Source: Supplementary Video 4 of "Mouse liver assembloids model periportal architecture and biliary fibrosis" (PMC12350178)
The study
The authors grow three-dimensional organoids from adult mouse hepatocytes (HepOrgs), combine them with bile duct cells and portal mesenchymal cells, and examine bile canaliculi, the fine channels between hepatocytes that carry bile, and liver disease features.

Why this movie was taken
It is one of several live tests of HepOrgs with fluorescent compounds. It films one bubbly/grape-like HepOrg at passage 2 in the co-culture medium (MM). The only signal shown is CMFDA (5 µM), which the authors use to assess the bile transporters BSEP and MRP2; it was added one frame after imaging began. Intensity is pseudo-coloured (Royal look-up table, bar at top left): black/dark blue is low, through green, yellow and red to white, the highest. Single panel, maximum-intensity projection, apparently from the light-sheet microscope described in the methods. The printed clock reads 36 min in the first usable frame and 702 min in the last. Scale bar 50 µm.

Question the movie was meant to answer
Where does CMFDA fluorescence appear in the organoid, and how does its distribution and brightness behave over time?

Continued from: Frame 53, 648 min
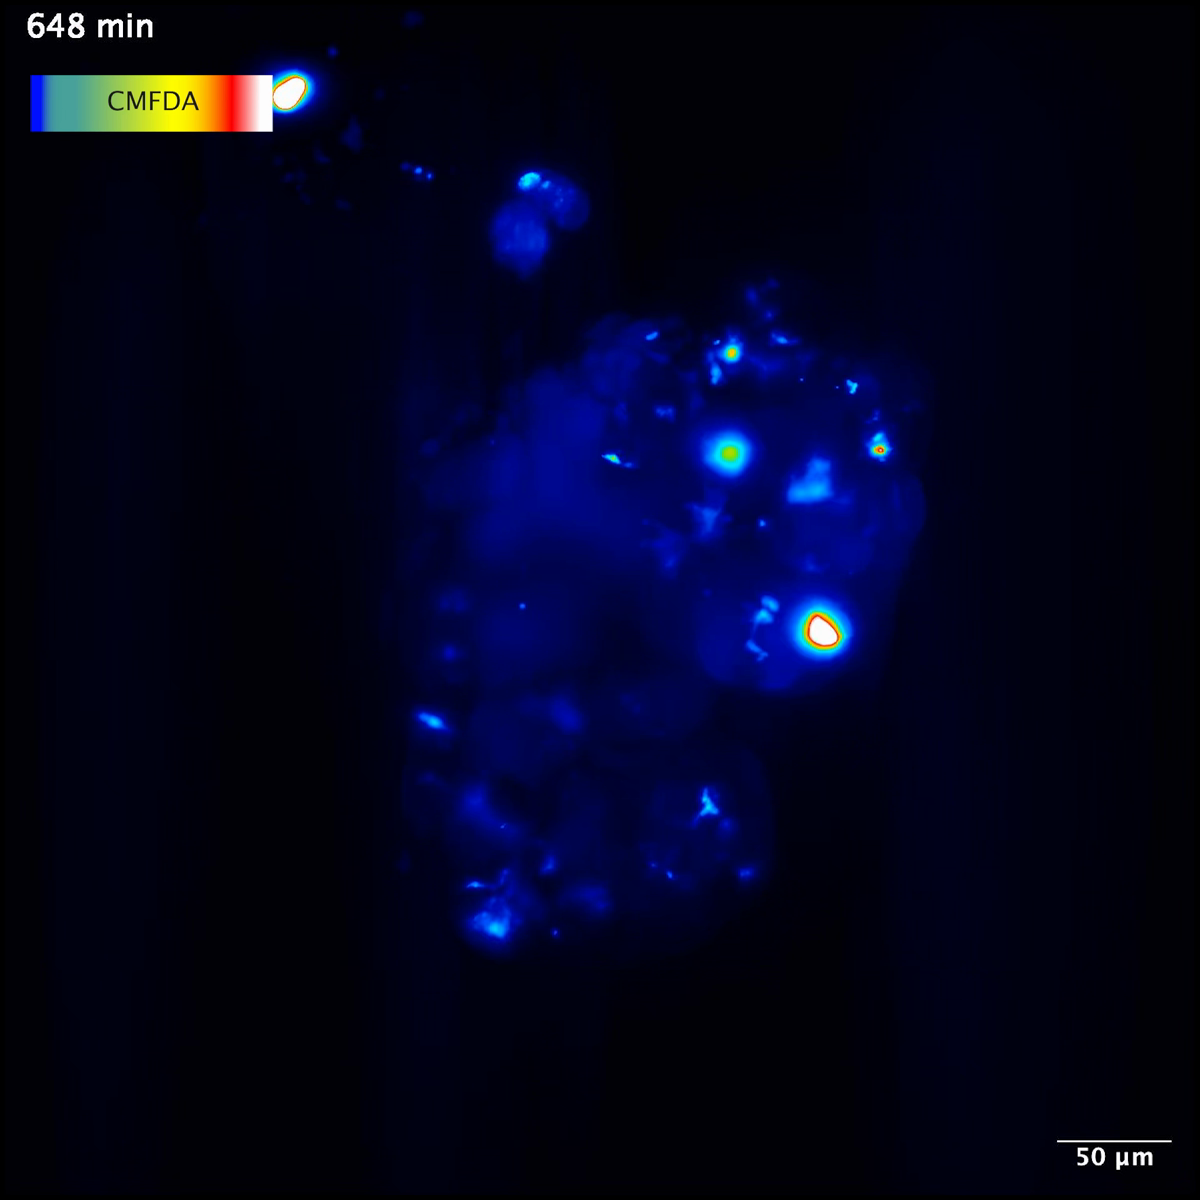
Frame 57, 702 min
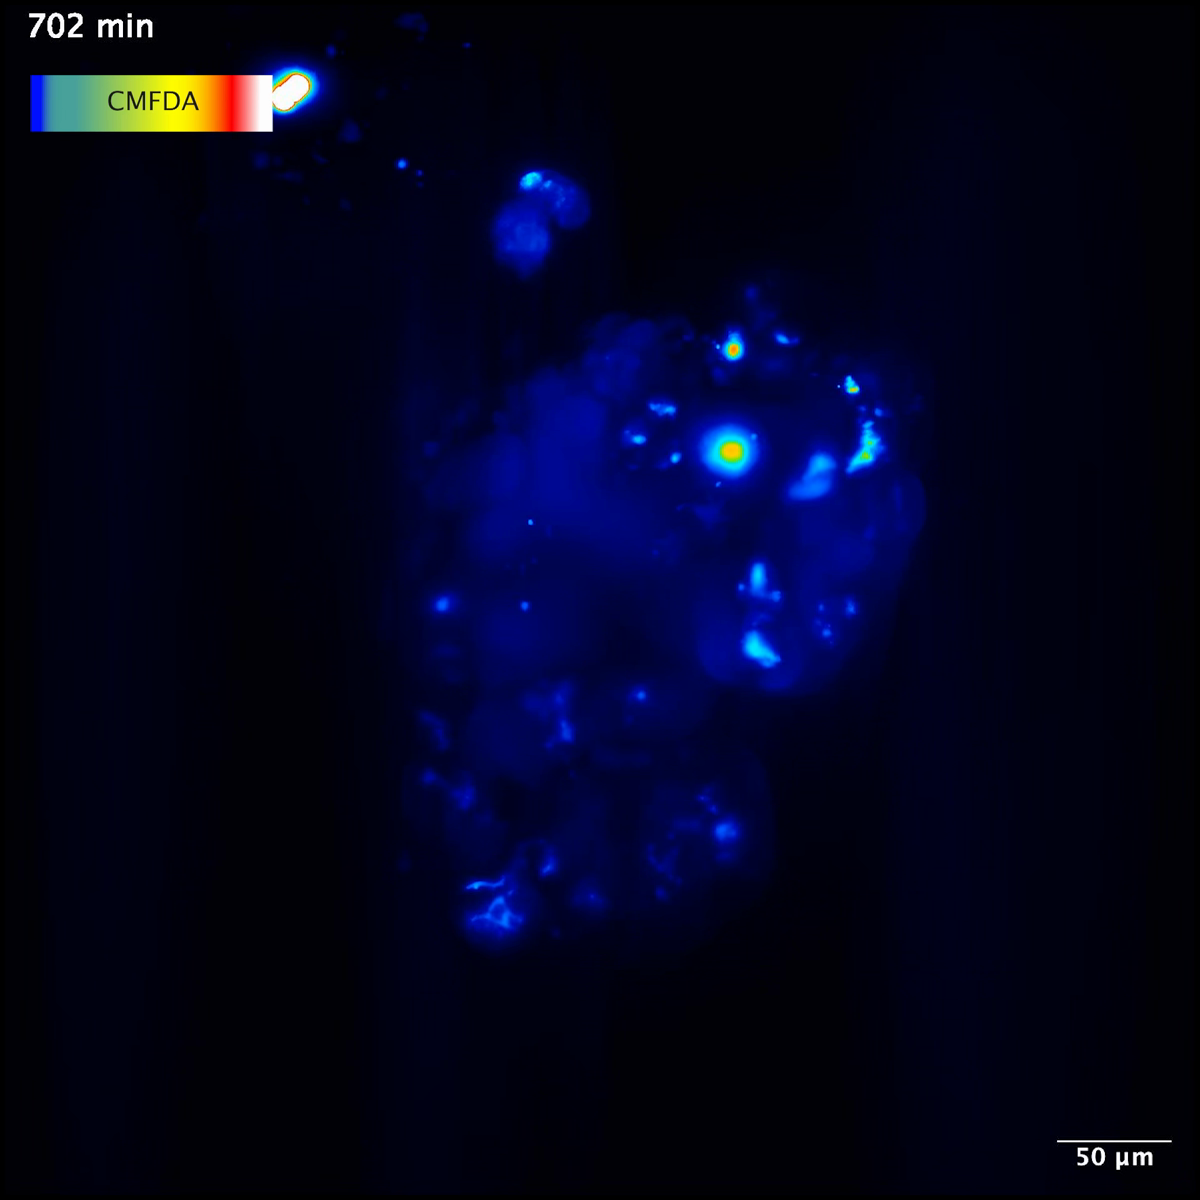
The paired upper-lobe lumens now change in opposite directions, as expected if bile-like fluid passed between neighbours. The round saturated lumen shrinks and dims by 666 min just as the branched space refills to saturation, then nearly vanishes at 684 as that space broadens. The branched space gains more signal than its neighbour loses, so renewed secretion or another source must probably contribute. The pair has also filled in step before, so lasting free exchange is unlikely. By 702 the branched space has itself collapsed to dim patches without its neighbour refilling, so the dye probably left by another route, perhaps leakage, diluted beyond detection. Contraction pushing contents through a briefly open channel remains possible, but no channel is visible.

The central round lumen keeps brightening, probably sealed, while an outer-edge stretch empties and refills. The lower lobe's far-end canaliculi dim to a faint branching network. After nearly 12 h, the cell bodies have diverged: those of the lower lobe have lost about half of their earlier haze or more, whereas those on the lumen-poor inner side of the upper lobe stay hazier than early in the movie, so some product is probably retained there. Elsewhere hepatocytes still concentrate product in lumens that discharge locally, probably through MRP2, though no inhibitor here tests which transporter does it.

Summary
Hepatocytes take up CMFDA, cleave and conjugate it, and pump the product across their apical membranes into closed canaliculi. At 36 min only a few tapering, tube-like or rounded spaces hold dye. By 72–108 min many sites across both lobes are bright, some saturated, against faint cell bodies, as expected if apical export concentrates the product. From 72 min lumens fill and empty on their own schedules. One upper-lobe lumen drops from saturation and recovers within about 36 min (342–378), widens until 522, empties by 558, is saturated again at 594 and drains by 684. Emptying probably reflects contraction, leakage or outflow, which frames every 18 min cannot separate. The sites along one margin drain by 468 min and never refill. By 702 the lower lobe is mostly drained, though its far-end network remains faintly visible; the upper lobe keeps a few filled lumens. Cell-body haze diverges: from 108 to 702 min it falls by about half in the lower lobe but rises on the upper lobe's inner side, mostly before about 380 min.

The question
The movie answers this partly. CMFDA product appears mainly in discrete branched, tubular and round spaces between hepatocytes, probably canaliculi and dilated lumens, with faint signal in cell bodies (36–108 min). The brightly filled area peaks at about 108 min in the lower lobe and 144–162 min in the upper, falls to a low at 558, partly recovers in the upper lobe by 684 and is low again at 702. Individual sites repeatedly fill and empty meanwhile (90–108, 342–378, 522–594, 648–702 min). An unsaturated round lumen inside the organoid brightens from about 558 to 702 min, which argues against bleaching as the main cause. Without an apical marker, some round spots could be dye-retaining cells, and projection hides depth and connections. In rat hepatocytes the glutathione conjugate of CMFDA is used to report Mrp2 [PMC3498151], but without inhibitors the movie cannot identify the transporter. Saturation also prevents measuring peak concentrations.

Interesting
First, many lumens discharge out of step, so pressure or contractility is probably controlled locally. I am confident of the asynchrony, but not of its cause. In cultured human hepatocytes, canaliculi contract every 20–30 min in step with myosin light-chain phosphorylation [PMC4867683], too fast for 18 min frames to follow. Faster imaging with an actin or myosin reporter, plus ROCK or myosin inhibition, would test contraction; a tight-junction reporter would test leakage.

Second, the paired upper-lobe lumens change reciprocally: one fades as its neighbour refills (648–684 min), suggesting brief coupling. My confidence is low. The same two fill together at 576–630, and across the organoid a lumen's discharge is not followed by filling of nearby lumens more often than chance predicts. Most dye therefore probably leaves by routes the movie does not show. Photoactivating a dye in one lumen and following it in three dimensions would test transfer.

Third, the upper lobe's inner side holds few bright lumens and keeps its haze while the lower lobe's cell bodies clear. These inner cells may be less polarised or export poorly, although projected thickness or scattered light could contribute. I am fairly confident of the divergence, but not of its cause. Staining for MRP2, ZO-1 and hepatocyte markers after imaging, with single-plane measurement of cytoplasmic dye, would show whether retention follows missing apical domains.

